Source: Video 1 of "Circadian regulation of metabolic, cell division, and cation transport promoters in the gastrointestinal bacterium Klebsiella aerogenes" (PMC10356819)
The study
The authors put plasmids carrying bacterial luciferase (luxCDABE) into the gut bacterium Klebsiella aerogenes, each driven by the promoter of one gene: coaE (coenzyme A synthesis), ftsZ (cell division) or mntH (manganese transport). They record light as a readout of promoter activity, with or without 1 nM melatonin in the medium.

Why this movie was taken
To image reporter light over time and space. Two 24-well plates, one above the other, are viewed in an IVIS imager at constant temperature (37°C in the text). Each inoculated well holds 1 mL semisolid EMB agar, spotted at its center with 1 µL of overnight culture and sealed with a cover glass. Grey is the photograph; the colour overlay is luminescence in counts, violet low to red high. The colour scale differs between first and last frames, so colours cannot be compared directly across frames. One 1 s exposure per hour; printed number 0 to 96, taken as hours. Which wells hold which reporter or melatonin is not stated. No scale bar.

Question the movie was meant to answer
How does the light from each well behave over the recording, and where in the well does it come from?

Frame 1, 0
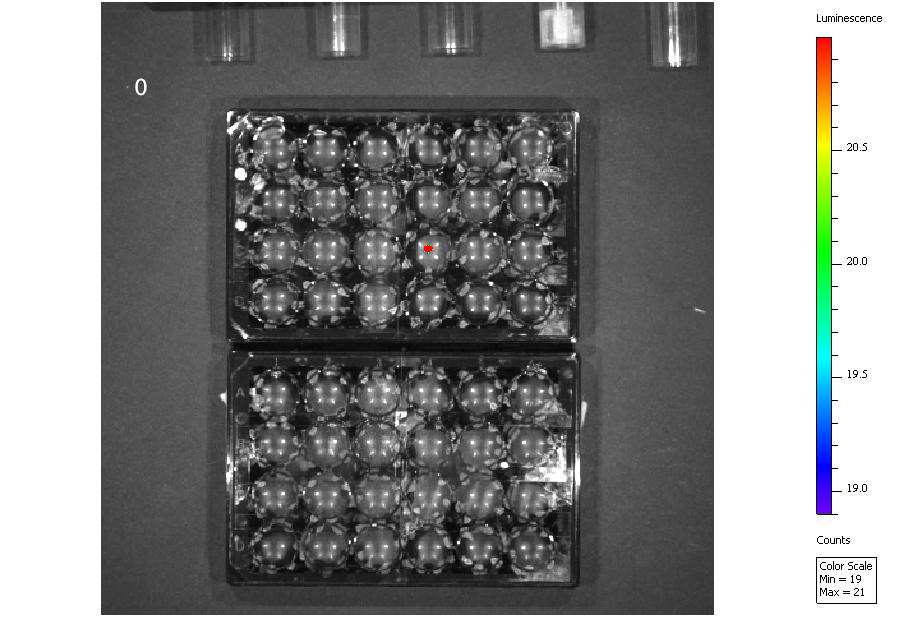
Each inoculated well is a small bacterial colony about to be founded: roughly a microlitre of stationary-phase *Klebsiella aerogenes* placed at the center of fresh semisolid agar. The cells carry *luxCDABE* behind the coaE, ftsZ or mntH promoter. When the promoter is active, LuxAB luciferase oxidizes FMNH2 and a fatty aldehyde with O2 and emits light, while LuxCDE remakes the aldehyde using ATP and NADPH, so no substrate need be added. Light therefore reports promoter activity multiplied by cell number, but also depends on oxygen and metabolic energy, which the cover glass may come to limit. *K. aerogenes* is generally motile, and semisolid agar lets swimming cells spread, so light could later move outward from the spot. The experiment asks when and where each colony glows, and whether melatonin alters this.

At clock 0 the population is essentially dark. Only one well of the upper plate shows detectable signal, a compact spot near its center, on a scale spanning just 19 to 21 counts. Its position fits light from the inoculum, probably luciferase carried over from the overnight culture, though one spot this faint could be detector noise. Elsewhere, the few cells present are probably too sparse or too inactive to register in 1 s; darkness does not mean they are absent or dead.

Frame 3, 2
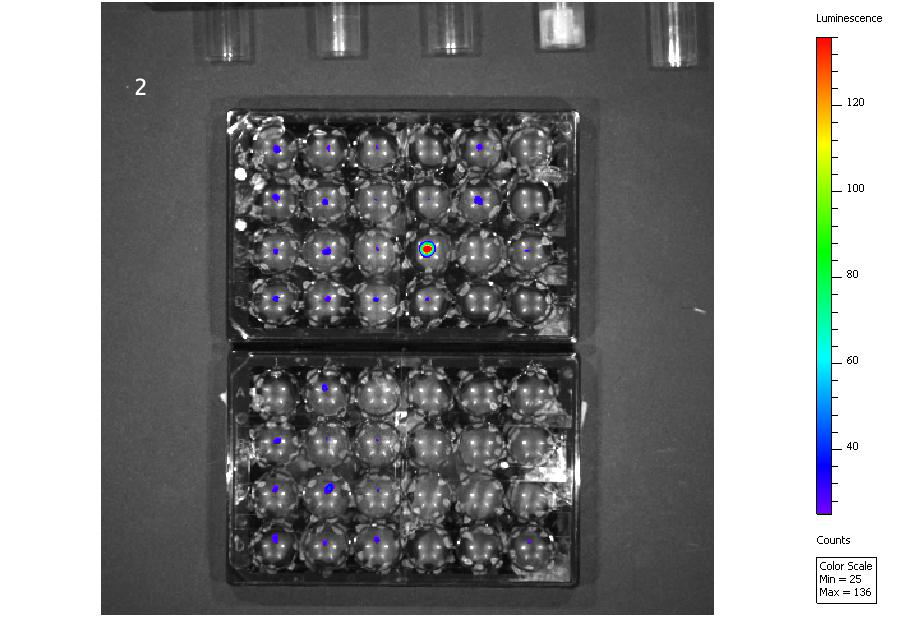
The founding cells are leaving lag and beginning to make light. Many wells now cross the detection threshold with a compact spot near the inoculation point, so the glow comes from where the cells were placed. The well that was faint at clock 0 stays lit in the same place, which makes detector noise, allowed for earlier, unlikely. The scale maximum, apparently set by this well, rises from 21 to 33 in the first hour and then to 136. A roughly fourfold rise in an hour could come from about two cell divisions alone, but promoter induction and restored energy supply as cells meet fresh nutrients probably contribute too.

Most lit wells lie in the first three columns of both plates, which may reflect reporter or treatment layout, though the key is not given. Dark wells may hold dimmer or slower populations, or none. Nothing shows outward swimming yet: the halo around the brightest spot is probably scattered light.

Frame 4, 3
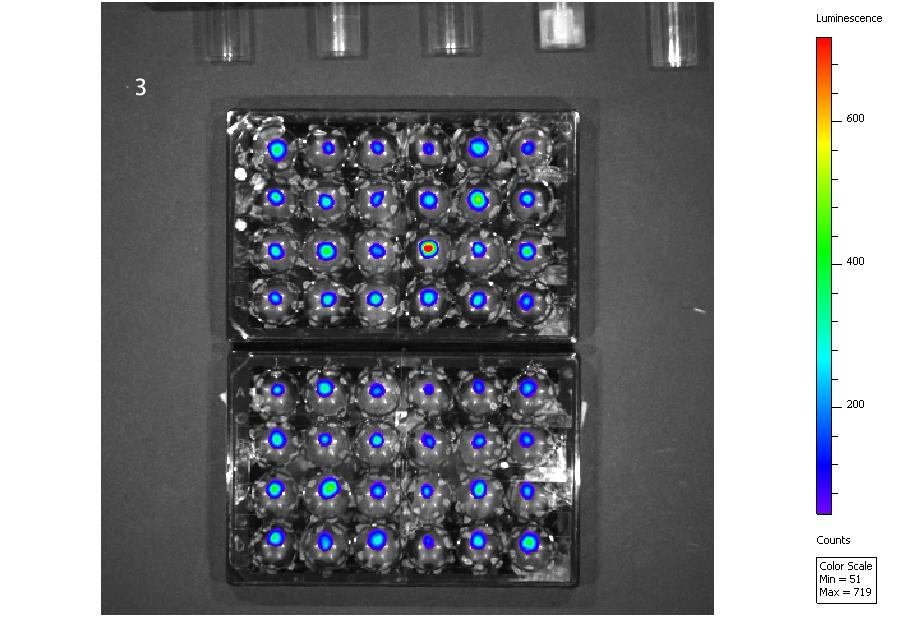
The populations are now in a steep, nearly synchronous rise in light output, and every one of the 48 wells glows from its inoculation point even though the display threshold has doubled to 51 counts. The wells dark at clock 2 therefore held live cells that were only dimmer or slower, and the bias toward the first three columns was mostly a matter of detection.

The leading well climbs about fivefold (scale maximum 136 to 719), but many others gain more, from about 25 counts or less to roughly 200–400, so its lead shrinks. A tenfold gain in an hour would need more than three doublings, faster than this species is likely to divide. Each cell is therefore probably also emitting more, through luciferase accumulation, promoter induction or restored FMNH2 and ATP supply. Oxygen does not yet seem limiting.

The glowing areas are broader but still centered; scattered light from brighter sources could explain this without swimming.

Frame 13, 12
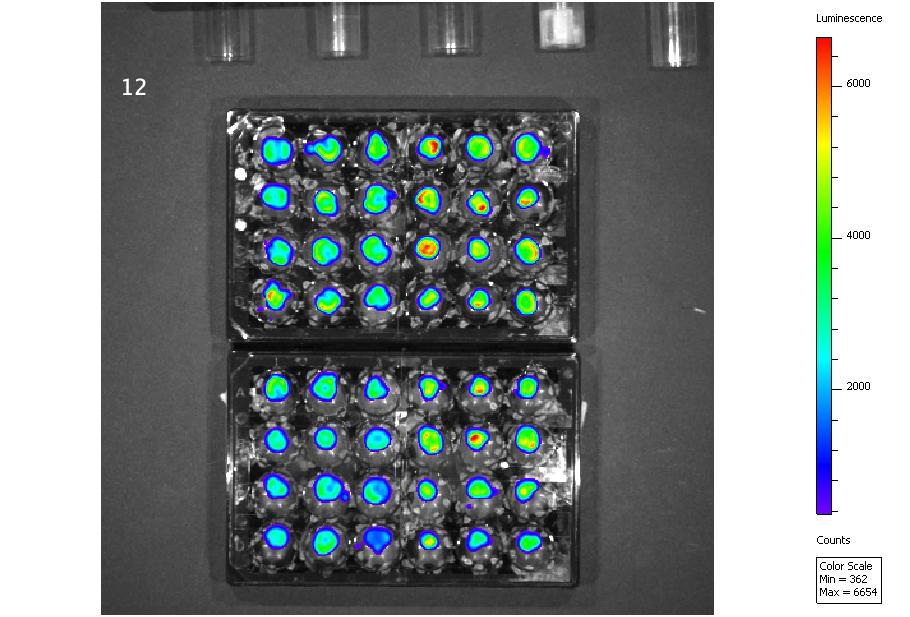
The colonies finish their steep rise, peak and begin to dim while spreading. The scale maximum climbs from 719 to 3500 in one hour, peaks at 12,321 at clock 7 (detector saturation, flagged at 6 and 7, makes the true peak uncertain), then falls steadily to 6654. Cell loss is unlikely to be the main cause this early. Dense cells under the cover glass are probably running short of oxygen, or entering stationary phase with lower promoter activity and FMNH2 supply.

By clock 5, columns 4–6 outshine columns 1–3 in both plates. Their summed light peaks near 8 and is down about a quarter by 12. Columns 1–3 also pass their local peak near 8, but their colonies double in area from 8 to 12, so their summed light is still rising. Reporter or treatment layout therefore remains plausible, more so than I allowed at clock 3.

Glowing areas become broad and lobed, with outlying patches from about clock 8, which simple scatter does not explain: cells have probably swum or been carried outward. Several colonies, more of them in columns 4–6, now have dimmer centers inside brighter rims or crescents, consistent with depletion where cells are oldest and with better-supplied cells outside.

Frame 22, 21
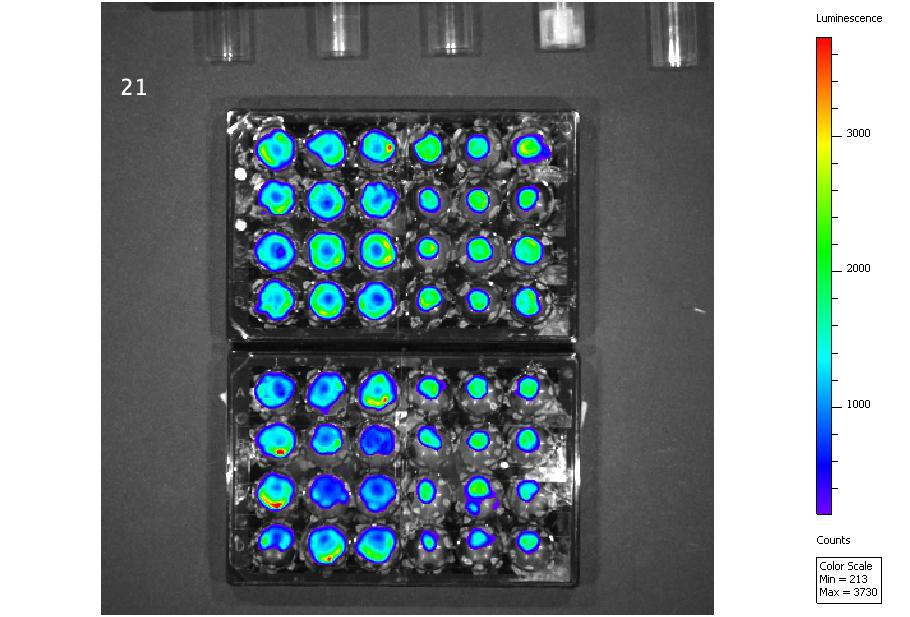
The two halves of each plate diverge: the active zone in columns 1–3 keeps moving outward, while columns 4–6 mainly dim. In columns 1–3, glowing areas roughly double again toward the well walls, and nearly all populations now have dim centers inside brighter rims, supporting the earlier idea of exhausted founders and better-supplied cells outside. Swimming or growth probably feeds the rim. Local brightness halves, yet their summed light crests near clock 15 and falls only about a sixth by 21, because more of the well is glowing. Columns 4–6 stay nearly the same size and lose more than half their light. The falling display threshold does not explain this, since the areas differ even when judged against each colony's own peak. If all wells share one host strain, it may reflect a promoter active only near the center, or a treatment effect: melatonin increases spreading of this species on semisolid agar (PMC4709092).

The scale maximum falls from 6654 to 3326 by clock 20, then ticks up to 3730 at 21. By then the brightest light comes mostly from edge crescents in columns 1–3, notably the lower plate's first column, not column 4 as at clock 12. Local oxygen entry at the cover-glass margin could explain such one-sided crescents. One small upturn does not show rhythmicity.

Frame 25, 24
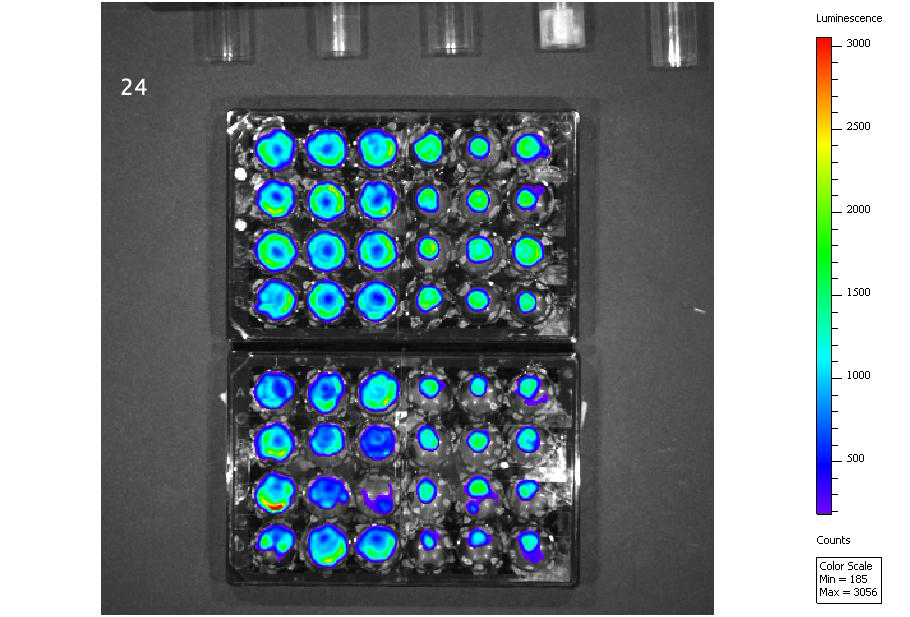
The colonies continue their slow decline, but one population in the lower plate (row C, column 3) shuts off abruptly. Its broad glow is still intact at clock 23; an hour later most of it is below threshold, leaving a patch near one wall and a thin fringe. The threshold rises only from 149 to 185, too little to explain the loss. Promoter shutdown alone would probably dim existing luciferase more gradually, so sudden oxygen or energy loss is more likely. Fermentation gas could also have displaced cells or agar; the background photograph has not been retaken since clock 0, so it could not show a bubble or condensation. Darkness does not prove death.

Elsewhere in columns 1–3, dim-centered rings persist, supporting depletion around the founders. Several marginal hot spots fade within hours, while the row C, column 1 crescent persists, suggesting edge supply that varies between wells. Columns 4–6 stay mostly compact; faint extensions in column 6 may be early spread or weak light revealed by the lower threshold. Upper D6 halves its footprint in the last hour while its peak falls only about a sixth, too fast for cells to retreat, so liquid over that colony may have changed how far its light is spread. The maximum falls to 2673, then reaches 3056, still no evidence of rhythm.

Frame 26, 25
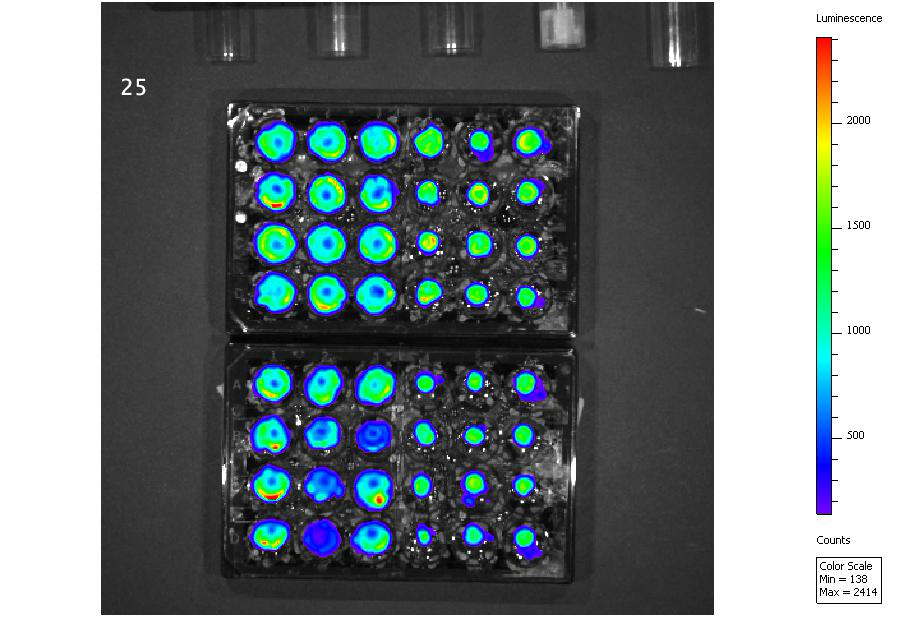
The population in the lower plate's row C, column 3 switches its light back on across what looks like a break in the recording. The glow of both plates shifts by about a tenth of the well spacing, and the background photograph, unchanged from clock 0 to 24, is replaced, so the plates were probably handled. The well again fills its earlier footprint, with a dim center and a marginal hot spot near the scale maximum, beside the patch that had stayed lit. A threshold drop from 185 to 138 cannot explain this. Such rapid recovery shows that most cells there had not died or been lost, and makes lasting gas displacement, which I allowed at clock 24, unlikely. Either existing luciferase was starved of oxygen or FMNH2 and handling resupplied it, perhaps from that margin, or handling cleared liquid that hid the light.

Row D, column 2 now does the reverse, falling from about 1750 to 480 counts while keeping its round outline, which suggests well-wide loss of oxygen or energy, or something in the light path, rather than retreat of cells. Upper C6 halves its footprint while its peak falls only about 15%, again more like a change in overlying liquid than in the cells. Elsewhere columns 1–3 keep their rings and columns 4–6 stay compact. These unsynchronized switches are not evidence of a shared rhythm.

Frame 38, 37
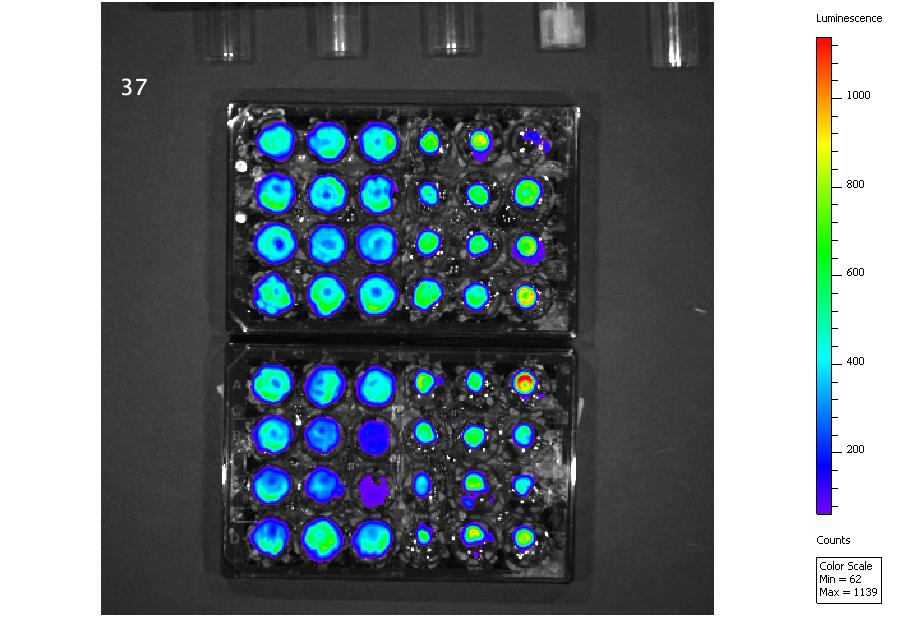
The colonies keep running down, and the strongest emission passes from the edge crescents of columns 1–3 to compact cores, chiefly in column 6. The scale maximum halves, from 2414 to 1139, with most of the fall by clock 33. The column 1 crescents fade to a more even few hundred counts, so their local oxygen or nutrient supply was probably temporary.

Some populations fail and recover on their own schedules. In the lower plate, row D, column 2 is back at about 1600 counts within one hour, by 26. Row C, column 3 dims over several hours to below threshold by 33, then hovers in and out of detection to 37. Its neighbours C2 and B3 also sink, then partly revive. In the upper plate, A6 fades to nothing between 27 and 30, returns to about 900 counts at 31, and is nearly out again by 36. Reversibility again argues against mass death and suggests fluctuating oxygen or FMNH2. The colonies' positions stay fixed, so handling cannot explain these switches.

Optical change is a serious alternative. Upper A4 at 30 and C5 at 31 halve their glowing footprints within an hour while their peaks fall only about a tenth, too fast for cells to retreat. Droplets or a liquid layer over the colony, spreading its light and then breaking, would do this, and might also hide a well. The unsynchronized losses show no shared rhythm.

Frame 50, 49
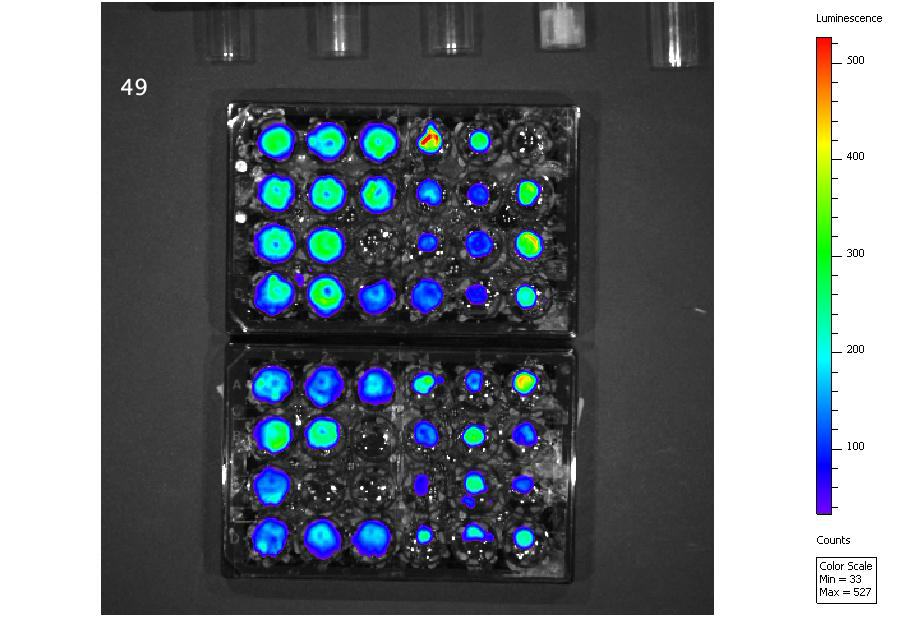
The populations continue to run down, and several now stay dark. The scale maximum falls steadily from 1139 to 604 by clock 45, then more slowly to 527. In the lower plate, C3 is gone by 39, C2 by 45 and B3 by 47. In the upper plate, A6 disappears by 41, while C3 falls from about 350 counts to almost nothing between 41 and 45. The display threshold drops from 62 to 33 meanwhile, so these losses are real. No well that goes dark recovers here, which makes lasting energy failure, cell death or drying more plausible than my reversibility argument suggested, though anoxic living cells would look the same.

Survivors decline unequally. Most upper columns 1–2 populations keep about half their light, while several in columns 4–5 lose about three-quarters or more. Lower A6 fades to under half, but upper A4 loses only about a quarter and becomes the brightest from 45, probably through better oxygen supply. Upper B6 halves its footprint at 40 with almost unchanged peak brightness, another change more likely in overlying liquid than in the cells. The staggered losses show no shared rhythm.

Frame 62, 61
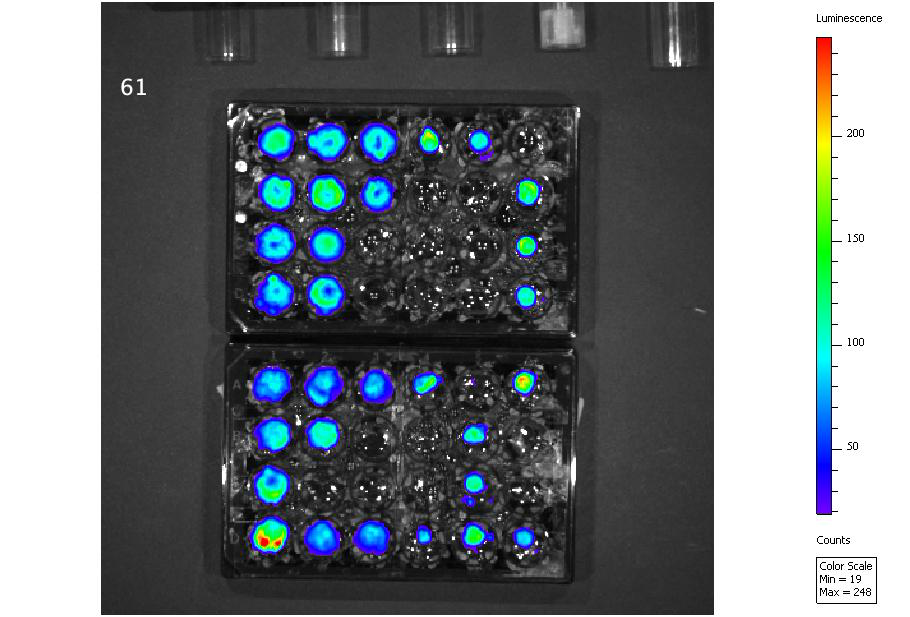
The colonies now divide into populations that go out and populations that persist. In upper rows B–D, columns 4 and 5 slide gradually below detection by clock 61, although the threshold falls from 33 to 19. Lower B4, C4, B6 and C6 also go dark, and A5 almost does. This slow fade suggests that luciferase or its energy supply is running down without replacement. Several pass through a ring first, clearest in upper B4 and C5, so the oldest central cells fail before the rim there; upper D4 instead leaves an arc around a core that stays lit. Upper D3 is different, falling from about 160 counts to nothing between 49 and 53, probably from a sharper loss of oxygen or energy.

Most of columns 1–2 lose half to 60% of their light. Upper A4 drops by over a third in one hour at 54 and then fades, though it stays among the brightest until 60, so any better supply there was temporary. Upper B6 at 55 and C6 at 61 halve their footprints in one hour with hardly any change in peak, again too fast for cells.

Lower D1 truly brightens, from roughly 150 counts at 54 to hot spots near 248 by 61, at the same two places beside one wall that glowed most around 28–30. Some cells there were therefore alive and able to respond, probably to renewed oxygen or nutrients at a lasting favourable site. One well's revival is not a shared rhythm.

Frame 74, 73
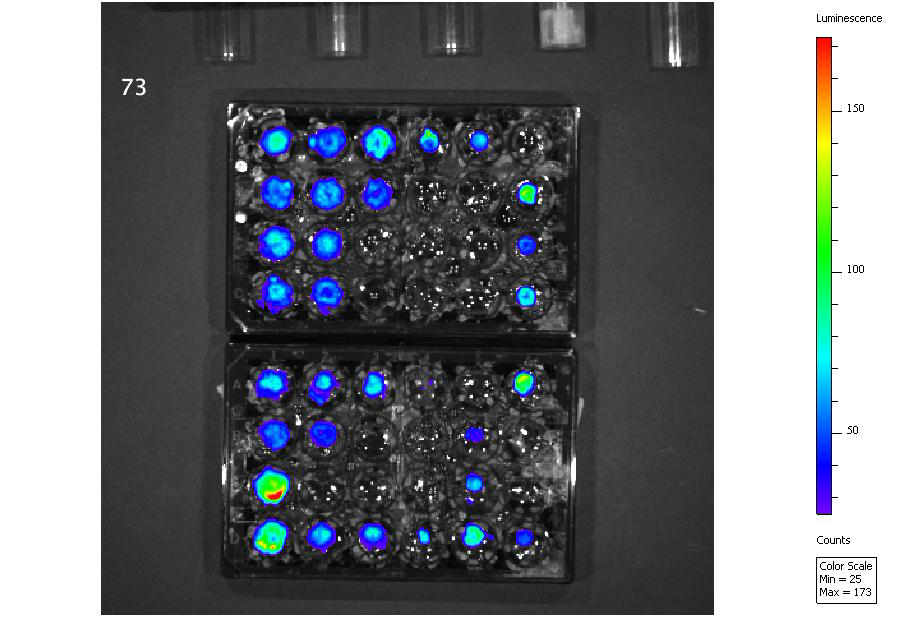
Most populations keep running down, but lower C1 revives strongly beside a wall, as D1 did earlier. Its brightest cells rise from roughly 170 counts at 61 to about 238 at 66–67, in a crescent against the same wall where one stood until about 30, then fall back to 173 by 73. D1 crests near 255 at 62 and falls to about 150. Cells in C1 were therefore alive and still had usable luciferase or could make more. The margin again suggests renewed oxygen or nutrients, perhaps as drying agar opens a gap. The two wells crest about five hours apart and the C1 crescent outlasts its peak, so this is not a shared rhythm.

Lower A4 fades steadily from over 100 counts to almost nothing, and lower B5 and upper C6 lose about two-thirds, consistent with luciferase or its energy supply running out. Upper B1 and B2 roughly halve, whereas upper A3 keeps about four-fifths of its peak. Upper B6 halves its footprint between 69 and 70, then its core climbs from about 95 to 120 counts by 73.

Lower A2, A3, D2 and D3 keep 80–90% of their core brightness while their edges disappear. The threshold rise from 19 to 25 exaggerates that retreat, but it shows that center-first failure, described at 61, is not general.

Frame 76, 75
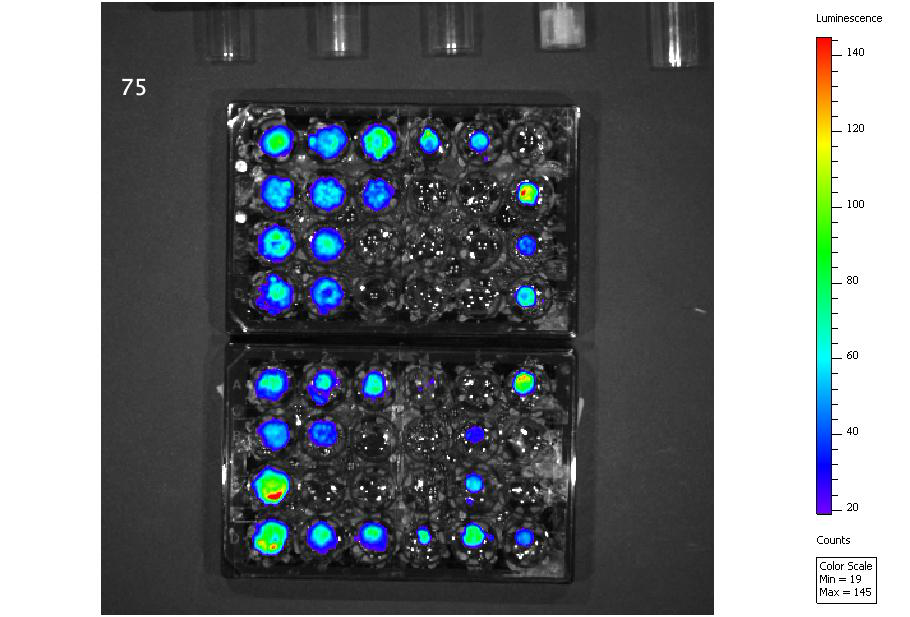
The system is now close to a plateau. Most surviving populations hold their light within about 10–20%, and the lower scale maximum (173 to 145) mainly reflects a modest fade of the lower C1 crescent. That crescent stays against the same wall, so whatever sustains those cells, probably local oxygen or nutrients, is waning slowly rather than cutting off.

Upper B6 is the exception: its compact core continues the climb begun near 70, from about 120 counts to about 130, reaching 144 at one side by 75. Those cells still have working luciferase and FMNH2 supply. Five hours of rise is more than flicker. Better oxygen access is more likely than regrowth, but promoter activity, or a changed light path after the footprint contracted at 70, cannot be excluded.

The threshold drop to 19 reveals no clear revival in the dark wells. Specks in lower A4 vanish and return with noise. The inner glow of lower A2, A3, D2 and D3 widens only slightly, which supports a real retreat at their edges.

